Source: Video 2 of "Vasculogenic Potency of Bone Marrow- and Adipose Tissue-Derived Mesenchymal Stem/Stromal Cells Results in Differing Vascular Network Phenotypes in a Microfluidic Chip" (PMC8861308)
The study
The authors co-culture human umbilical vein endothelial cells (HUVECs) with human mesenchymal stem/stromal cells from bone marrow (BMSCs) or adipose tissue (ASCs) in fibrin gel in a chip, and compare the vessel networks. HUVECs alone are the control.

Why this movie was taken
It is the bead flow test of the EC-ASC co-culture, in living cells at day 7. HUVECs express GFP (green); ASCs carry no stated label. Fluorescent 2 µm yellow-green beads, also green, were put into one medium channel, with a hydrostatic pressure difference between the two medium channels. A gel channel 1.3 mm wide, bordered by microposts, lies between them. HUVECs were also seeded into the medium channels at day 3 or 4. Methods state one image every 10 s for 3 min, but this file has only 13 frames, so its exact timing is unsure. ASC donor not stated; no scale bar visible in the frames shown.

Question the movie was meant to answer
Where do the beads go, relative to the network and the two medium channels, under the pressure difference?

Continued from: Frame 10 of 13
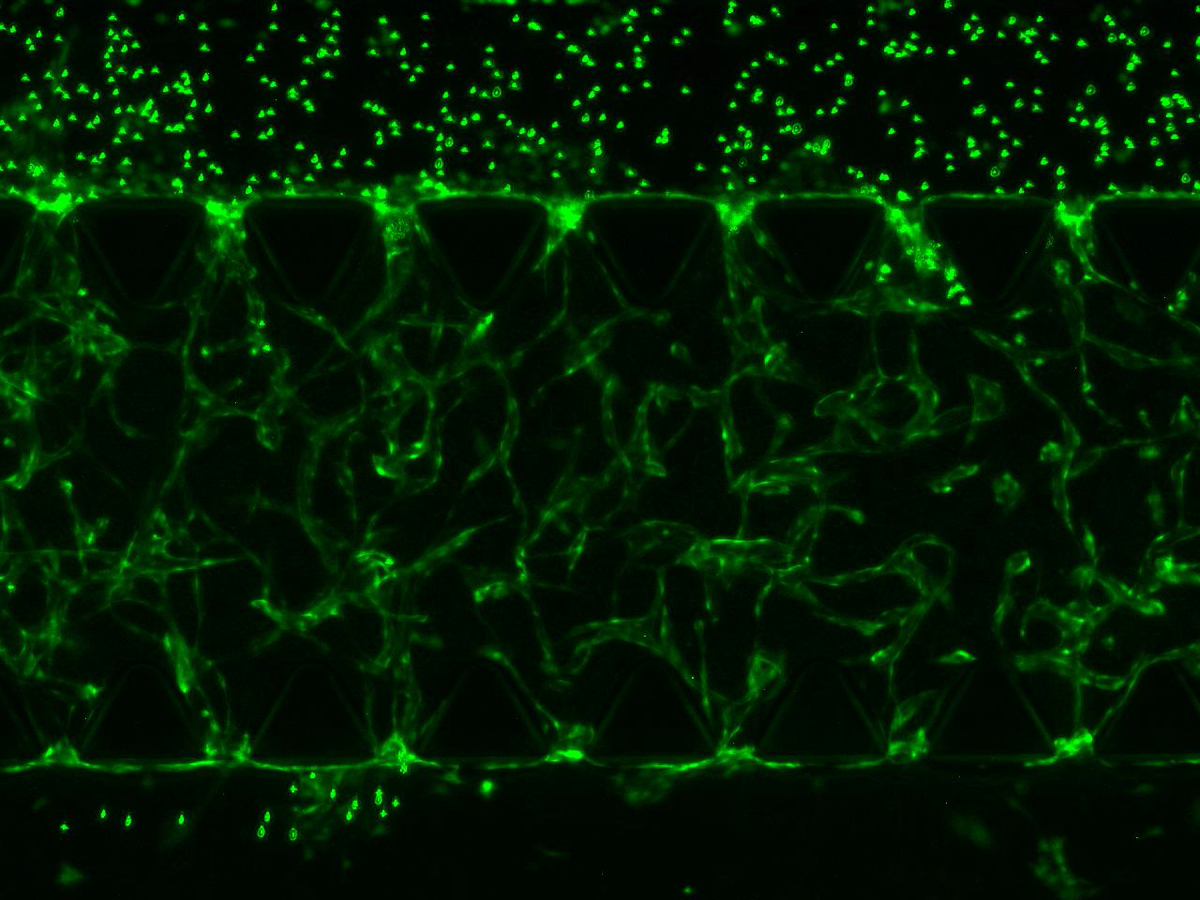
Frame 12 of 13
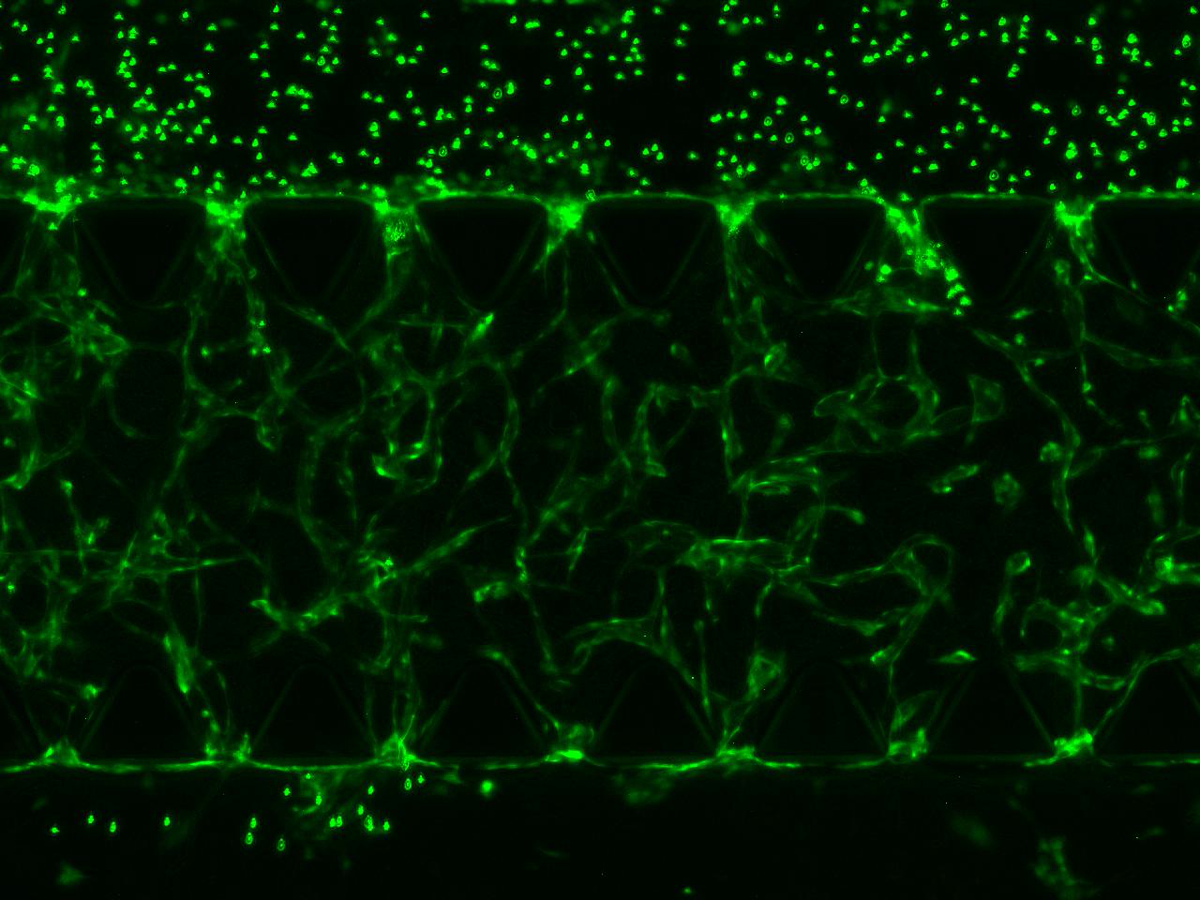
The network is still passing beads through its single active outlet. The bead at the endothelium-lined mouth has moved out into the opposite channel and others follow it, bringing the recent group from about eight to about eleven. Curved streaks run down to the mouth in both frames, so beads are entering the outlet at speed. Those released earlier have moved away from the gel border as well as along the channel, as expected if medium leaving the vessel pushes them outward.

Farther upstream, a streak in the oblique branch comes with a faint line entering from above, where a wide vessel descends from the middle of the gel. This suggests how beads reach the oblique branch. Then a thin streak runs down the supply branch from its entrance on the loaded side and past the lodged bead, which narrows the lumen but does not close it. The wide vessel lies between these two stretches, so it is probably the missing link, though no bead is seen inside it.

In the clogged entrance, a bead has entered the mouth, a thin curved trace runs among the trapped beads, and a small spot appears just beyond the lodged row, whose beads hold their places. Slow seepage past a constriction, or through a small gap beside the post, is possible. The endothelial branches keep their shape, and no other outlet clearly releases beads.

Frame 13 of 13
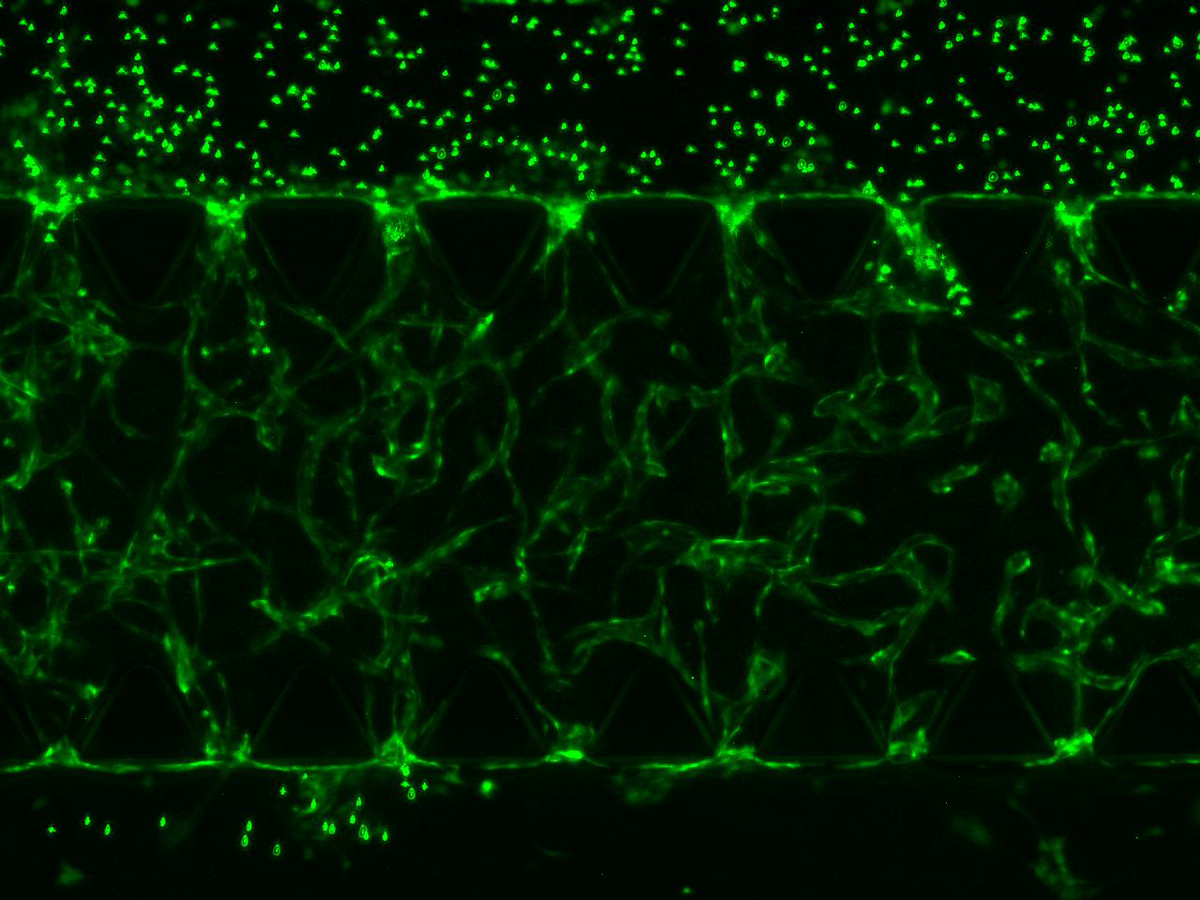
The network passes one or two more beads through its active outlet, while older beads drift only slightly along the channel. A faint curved streak runs down to the endothelium-lined mouth, and a brighter one sweeps from the oblique branch over the top of the loop, so at least two parts of the route are carrying beads in this frame.

At the far end of the loaded side, another entrance is slowly taking up beads. Two now lie just inside it, one deeper than the bead there before, but nothing shows where they go.

The supply branch holds only its lodged bead this time. The streaks that ran past that bead earlier still make this branch the best-supported inlet of the route. The entrance directly opposite the outlet opens into a wide vessel and holds a finely speckled patch that shifts a little, yet no streak leaves it, so it is less likely to be feeding the outlet.

With the clogged entrance and network shape essentially unchanged, the movie supports a perfusable path from one loaded-side entrance across the gel to one outlet, although no single bead was followed the whole way.

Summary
HUVECs, supported by unlabelled ASCs, form a branched network across the fibrin gel and line its borders. Pressure moves beads from the loaded channel, and the network carries a minority across. Times assume 10 s per frame, which is unconfirmed. Trails in the loaded channel shortened from long (frame 1, 0 s) to short dashes (frame 3, 20 s) and near-points by frame 5 (40 s), and lengthwise drift in both channels faded further until about frame 11 (100 s). Nine beads were already in the opposite channel beside one endothelium-lined gap, so that outlet probably worked before the movie began. A tenth had joined them by frame 2, and the outlet then released beads repeatedly from frame 5: three recent beads by frame 6, about eight by frame 10 and about twelve by frame 13 (120 s). Brief bead streaks followed vessel courses inside the gel in frame 1 and in every frame from 4 on. They mark a supply branch from a loaded-side entrance one gap along, an oblique branch, a small loop and the branch down to the outlet. One loaded-side entrance kept accumulating beads. The endothelial branches kept their shape, so changes in bead movement came from flow rather than vessel remodelling.

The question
Largely answered. Most beads stay in the loaded channel or collect at its entrances, and a minority reach the opposite channel, all through one visible outlet. Streaks inside the branches favour travel through an open lumen over random leakage. The inlet is probably the supply branch, where streaks recur in frames 5 to 8, 10 and 12. The middle of the route, probably a wide vessel between that branch and the oblique one, shows no bead, and no bead was followed across, so a leak along that part is not excluded. In the paper's companion movies, beads stream along several routes and fill the opposite channel in the BMSC co-culture, whereas with HUVECs alone they pack every entrance and no comparable delivery to the opposite channel is seen. One movie per condition cannot rank the stromal cells, and green beads are hard to separate from GFP when they stop.

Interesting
1. One inlet and one outlet dominate, although several gaps hold endothelial branches. Flow may favour one low-resistance path, so branching would overstate perfusion. The concentration is clear here; its cause is a guess. Perfuse differently coloured beads or dextran, then reconstruct lumens by confocal microscopy.

2. Beads pack in one entrance, including a row along a post, with slow additions throughout. Packing alone does not show a vessel, since beads also pile up at the gaps with HUVECs alone. A constriction, blind lumen, adhesion or gap between gel and post could trap them. Retention is clear, its cause uncertain. Reverse the pressure, compare smaller or non-adhesive beads, and image the endothelial wall in section.

3. Delivery seems to rise as lengthwise flow fades: about two arrivals in the first 40 s, then about eleven in the next 80 s. Losing the sweep past the vessel mouths may let more beads turn into the inlet, or arrivals may simply be random at such small numbers. Confidence is low. Hold the cross-gel pressure fixed, vary the lengthwise flow, and count red beads entering and leaving with high-speed imaging.

